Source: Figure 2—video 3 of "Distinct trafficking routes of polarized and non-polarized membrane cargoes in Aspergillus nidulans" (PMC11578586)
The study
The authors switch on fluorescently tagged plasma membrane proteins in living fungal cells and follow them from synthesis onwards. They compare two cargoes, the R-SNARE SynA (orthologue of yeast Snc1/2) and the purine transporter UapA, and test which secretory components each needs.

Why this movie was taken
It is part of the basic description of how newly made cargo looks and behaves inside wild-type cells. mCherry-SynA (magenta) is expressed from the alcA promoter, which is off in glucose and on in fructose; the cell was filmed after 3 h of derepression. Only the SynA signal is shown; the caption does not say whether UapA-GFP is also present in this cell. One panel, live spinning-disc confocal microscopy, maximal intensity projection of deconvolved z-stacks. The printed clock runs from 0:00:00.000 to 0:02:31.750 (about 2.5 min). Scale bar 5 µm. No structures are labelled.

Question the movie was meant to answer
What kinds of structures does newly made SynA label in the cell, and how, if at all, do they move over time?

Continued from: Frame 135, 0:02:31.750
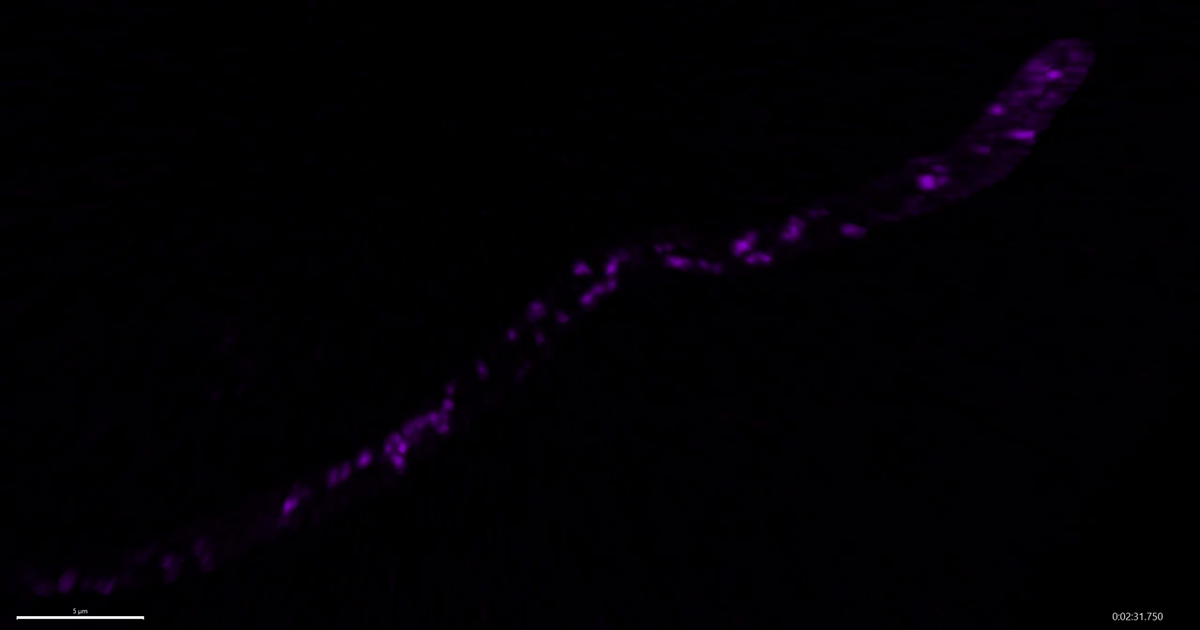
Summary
SynA, a vesicle R-SNARE, enters membranes at the ER and, from other work, passes through scattered Golgi cisternae before carriers deliver it to the tip, where endocytosis recycles it (PMC5880334). After 3 h of derepression, visible SynA lies in puncta, rods, clusters and beaded threads along nearly 50 µm of hypha, with diffuse signal mainly in the broader tip region.

These membranes keep rough neighbourhoods but constantly change form. A ring present at 0:00:13 is gone by 0:00:20, and rods and puncta interchange from 0:00:27 onward. Behind the bend, a thread forms by 0:01:15, reaches about 4 µm by 0:01:43, then retreats and is mostly puncta by 0:02:24. The movements that could be followed were mostly about 0.1–0.3 µm/s and went both ways, so local pulling and tethering are more likely than bulk flow. At the apex, bright SynA lies within about 0.5 µm of the tip edge from 0:00:34 to 0:01:16, peaks there at 0:01:02, then withdraws to more than 1 µm by 0:01:50, so no stable cap forms.

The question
The movie answers the question partly. It clearly shows that SynA labels mainly discrete internal structures: puncta about 0.3–0.5 µm across, rods, clusters and beaded, thread-like arrays (0:00:00, 0:00:13, 0:00:34, 0:01:43). They are dynamic, shifting short distances in both directions and repeatedly elongating, beading and regrouping; the thread behind the bend shows this best (0:01:15–0:02:24).

It does not identify the compartments, because no marker is shown. In companion movies of the same study, new SynA overlaps the late-Golgi marker PH-OSBP much more than the early-Golgi marker SedV (reported Pearson coefficients 0.74 and 0.04), so late Golgi is the best reading for many of these structures, in other cells and not proven for the threads. Nor does the movie prove that threads are continuous tubules, since projection could align separate puncta. At about 6.9 s per time point, fast carriers could be missed and individual structures cannot always be matched.

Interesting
1. SynA threads lengthen and bead reversibly. They could be motor-stretched Golgi or endosomal tubules, or small membranes sliding along a shared track. The behaviour is fairly certain, the continuity is not. Sub-second super-resolution imaging with late-Golgi, endosome and microtubule markers, with and without benomyl or latrunculin, would test this.

2. Some sites stay occupied while their membranes remodel, notably the bright body at the base of the tip region, which holds its place to within about 0.2 µm in all frames. A scaffold or nearby ER exit site might anchor it. Recurrent occupancy is fairly certain, anchoring is a guess. Imaging PH-OSBP and Sec13 beside SynA and bleaching single sites would show which compartment it is and whether it refills.

3. SynA visits the tip edge for about 40 s without building a cap, while the tip outline advances only about 0.2 µm in 2.5 min. Rapidly growing hyphae extend about 1 µm/min and hold SynA in an apical crescent (PMC5880334), so this tip is probably growing slowly, if at all, and delivery may come in bursts. Confidence in the growth is low, since drift is possible. Longer, faster filming with a wall dye, a surface marker and RAB11 would test it.

